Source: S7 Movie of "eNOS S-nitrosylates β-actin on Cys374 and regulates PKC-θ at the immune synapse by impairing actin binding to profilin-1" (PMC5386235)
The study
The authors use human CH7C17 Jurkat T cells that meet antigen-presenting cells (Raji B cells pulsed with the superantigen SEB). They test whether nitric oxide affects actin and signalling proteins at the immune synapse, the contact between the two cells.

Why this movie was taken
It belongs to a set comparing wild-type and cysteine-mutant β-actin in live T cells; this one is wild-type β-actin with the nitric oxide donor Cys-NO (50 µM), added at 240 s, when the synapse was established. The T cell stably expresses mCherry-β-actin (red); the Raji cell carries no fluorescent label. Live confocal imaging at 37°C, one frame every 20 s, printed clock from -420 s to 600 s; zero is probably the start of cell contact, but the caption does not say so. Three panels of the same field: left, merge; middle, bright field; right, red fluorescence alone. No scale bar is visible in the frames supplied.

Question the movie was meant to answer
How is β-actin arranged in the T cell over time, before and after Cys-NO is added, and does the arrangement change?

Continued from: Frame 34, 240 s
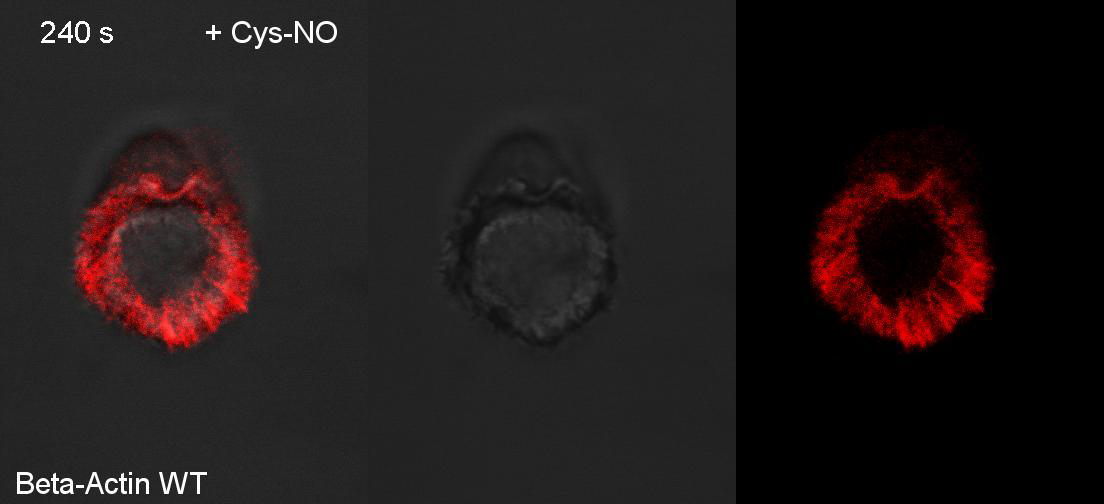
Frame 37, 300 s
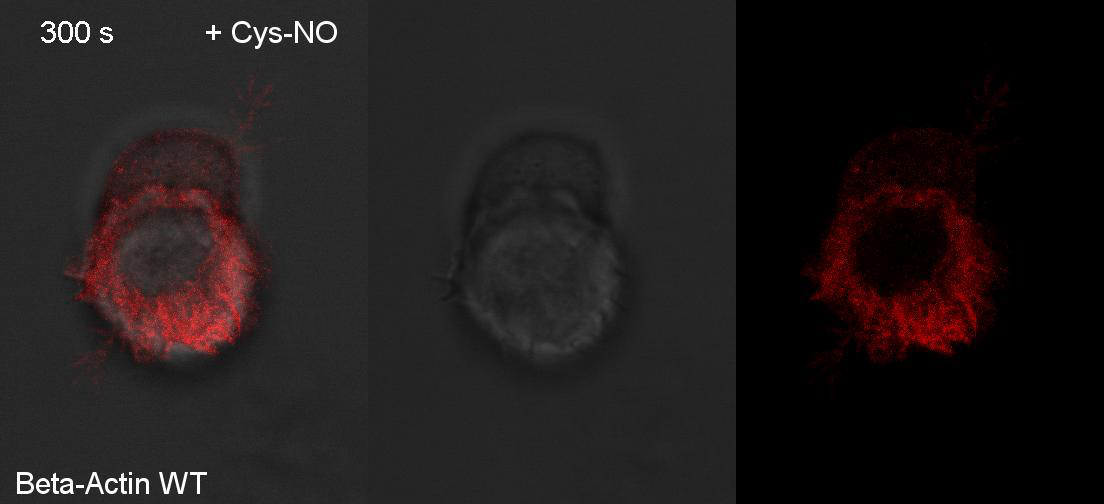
The T cell keeps its synapse through the first minute of Cys-NO, but its actin ring becomes dimmer and less orderly. The actin-poor centre stays open at similar width, while the radial streaks across the Raji cell, still clear at 260 s, give way by 300 s to a mottled band with a ragged edge. Short spikes and notches interrupt the sides, and the Raji cell's far border now extends beyond the ring. Weaker assembly or faster disassembly at the rim could explain this, possibly through NO modifying β-actin or its regulators, but turnover preceded the donor and this movie alone cannot assign the cause.

The Raji cell's steady advance over the T cell also stops: its far border settles close to where it was at 220 s. Pulling may have ended, or the cells may simply have reached full overlap.

The tail and opposite tuft return at 260 s, so most of the focus shift was transient. Dense ring β-actin at 300 s covers only about three-fifths of its area at 220 s, although the cell body is about as bright at both times, which argues against uniform bleaching. The tail is still fainter than at 220 s, so focus may contribute to the ring's dimming.

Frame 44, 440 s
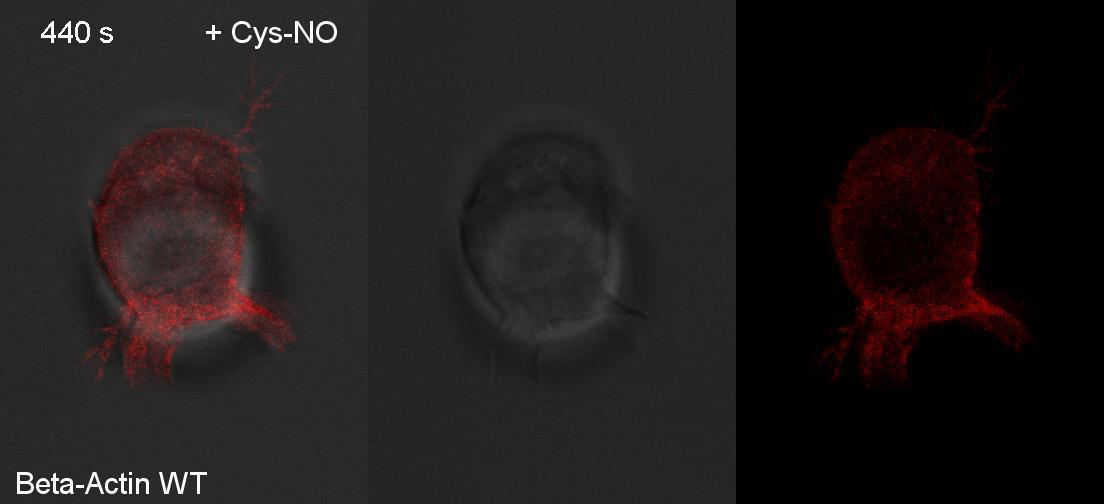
The T cell loses its synaptic actin ring over the second and third minutes of Cys-NO, and β-actin reappears in its body, cortex and two protrusions. The ring persists at 320 s but thins by 340 s. By 380 s only a faint arc remains on the T-cell side, and by 400 s β-actin outlines one elongated cell body, with no separate ring. The broad band across the Raji cell has meanwhile drawn into two corners, which lengthen into ribbed processes with a concave edge between them.

From 340 to 440 s the T-cell body nearly doubles in β-actin brightness while total signal in the plane falls by less than a tenth. Bleaching cannot do that. Ring filaments probably disassemble and return their β-actin to the cytoplasm and cortex, reversing the dimming seen when the ring formed. In PC12 cells, NO donors lower filamentous actin to under half within 5 min (PMC3295738), so NO is a plausible trigger. Spontaneous symmetry breaking is another: T-cell synapses in other work also end in polarisation, usually after about 10 min (PMC7049817).

The tail and tuft stay equally bright from 340 s, which weakens a change of plane as the main cause, although rotation of the contact remains possible. The cells still overlap, so loss of the ring does not demonstrate separation.

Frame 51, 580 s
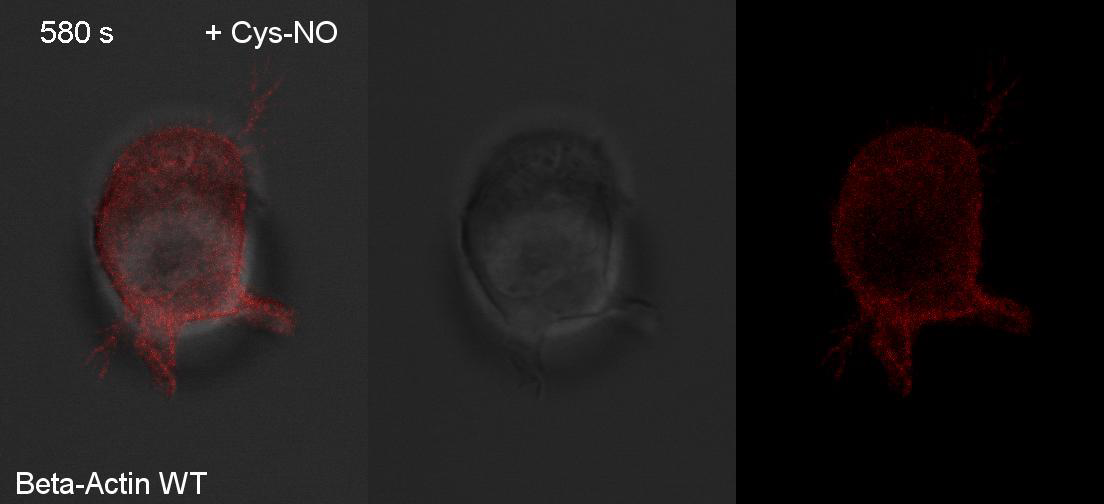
The T cell settles into a ring-less state, with no rebuilding of its synaptic actin more than five minutes after Cys-NO. Its body outline and overlap with the Raji cell barely change, so the fast dismantling is over.

What remains active is the front. The broad process at one corner narrows as its two ribs converge between 480 and 500 s, then tapers to a point whose tip stays extended. The opposite process slims slightly and swings outward, while a thin, cleaner β-actin edge spans the gap between them. Narrowing with the tips held out suggests anchored processes losing their sheet while ribs bundle and cortical tension pulls the edge taut, probably with too little Arp2/3 assembly to refill it.

β-actin keeps fading in the front and its processes, but the body brightens until about 460 s and then holds level, and the side cortex and tail change little. Local disassembly with return of β-actin to the body fits this better than bleaching, which should dim every part together. Sustained ring loss fits an NO effect, but a contact lying outside this plane, or natural synapse decay, remains possible.

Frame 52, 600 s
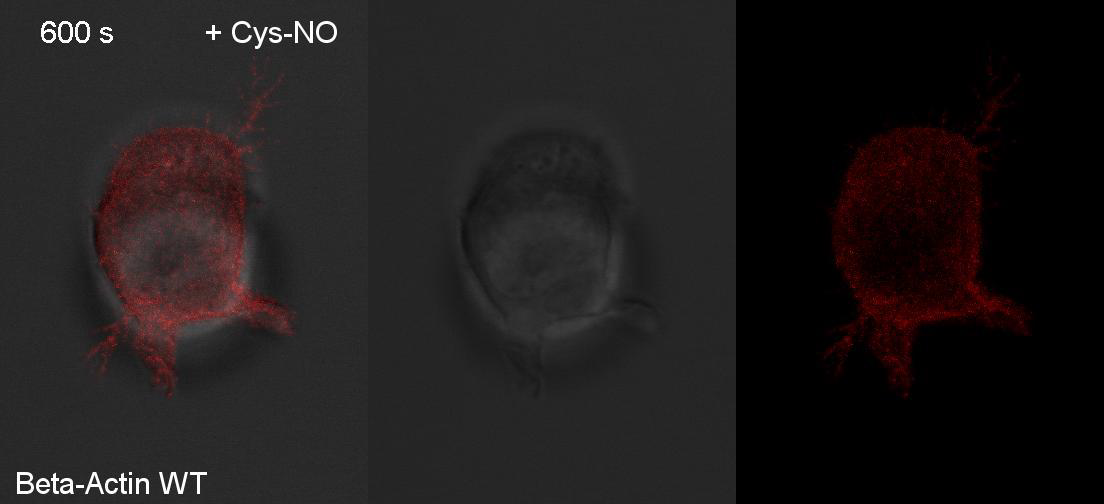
The T cell does not visibly change its organisation in this last interval. Its body outline, two front processes, tail and overlap with the Raji cell all stay in place, and no synaptic ring reforms six minutes after Cys-NO. Fine side branches near the tail and short hairs on the body become slightly clearer while the cortical outline softens, so the plane probably shifted slightly toward the substrate. The body keeps its brightness.

Over the whole movie, β-actin moves from exploratory ruffles into a contact patch, then a cleared ring as the body empties, and after the donor back into the body, a thin cortex and a few probably anchored processes. That sequence fits NO weakening rim assembly or destabilising filaments, possibly through β-actin cysteines. Another wild-type cell from the same study, filmed with no donor marked, kept a dense ring until its last frame at 420 s, about five and a half minutes after that ring appeared, and its body stayed dim. Ring loss by this age is therefore not inevitable. One cell on each side still cannot separate an NO effect from natural synapse decay or from a disturbance during addition; cysteine mutants given the same donor would test the thiol explanation.

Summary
The T cell uses β-actin first to explore, then to build a synapse. From -420 to about -280 s it is polarised, ruffling at a β-actin-rich front and trailing a thin tail. The Raji cell enters at -360 s and seems to touch it at about -260 s, but the T cell only probes until about -40 s. β-actin then gathers at the Raji border, forms a dense patch at 0 s and a ring by 20 s, as the Raji cell rolls or tips over the T cell. Receptor-triggered Arp2/3 assembly at the rim, with inward flow and disassembly in the middle, probably produces this, and the body loses about two thirds of its β-actin signal by 100 s. The centre clears most by 60 s and spreading stalls by 160 s. From about 60 to 220 s the Raji cell is drawn over the T cell by about a third of its diameter, and the T-cell-side rim thins, all before Cys-NO. After addition at 240 s that advance stops, and the ring becomes dimmer and ragged by 300 s and is lost by 400 s. From 340 to 460 s the body roughly doubles in β-actin, so the ring's actin probably returns there. To 600 s, β-actin stays in the body, a thin cortex, the tail and a few probably anchored processes, while the cells still overlap. NO could weaken rim assembly or destabilise filaments.

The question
The movie answers partly. It shows the arrangement changing clearly: β-actin lies in a front and cortex before contact (-420, -300 s), in a dense, cleared ring at the synapse (40 to 260 s), and in the body, a thin cortex and separate processes after Cys-NO (400 to 600 s). The ring becomes disordered within 60 s of the donor and never reforms. Frames at 220 and 340 s show similar tail and body brightness, so they probably sample similar planes; between them dense ring actin loses about 70% of its area, against about 30% in the 120 s before.

It does not show that NO caused the loss. The ring was already declining before 240 s, and adding the donor disturbed the focus and perhaps the cells. Bleaching is a weak explanation, because the body brightens as the ring fades. The study's other wild-type cell, with no donor marked, keeps its ring to 420 s, when that ring is about five and a half minutes old; here the ring is lost about six minutes after forming. That comparison favours a donor effect but is one cell against one, imaged at a different rate. Cysteine mutants given the same donor would test the thiol explanation.

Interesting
1. The T cell touches the Raji cell for more than three minutes, with only a faint, brief border streak, before its actin responds, then makes a ring within about 60 s. This could mean that receptor signalling must cross a threshold. I am moderately sure of the delay, since first contact is judged in bright field. Imaging calcium with actin, at different SEB doses, would test it.

2. The tail persists through synapse formation and ring loss, apart from 240 s, when focus probably shifted. After the ring is lost, the new processes point away from the tail, as the old front did. The T cell may keep a second, substrate-anchored pole independent of receptor signalling, and ring loss may be a return to that polarity. I am fairly sure that the tail persists, but not of its anchorage. Interference reflection imaging, uropod markers and a non-adhesive surface would test this.

3. β-actin leaves the body as the ring forms and returns as the ring is lost, while its band across the Raji cell draws into corner processes that taper with tips extended. The ring may hold a large share of a shared actin pool, and bundled, adhesion-anchored actin may resist whatever removes the branched network. I am fairly sure of the brightness changes, less of the cause, because one plane cannot count the whole pool. Z-stacks with a filament-specific probe, Arp2/3 and LFA-1 markers, with and without Cys-NO, would test this.

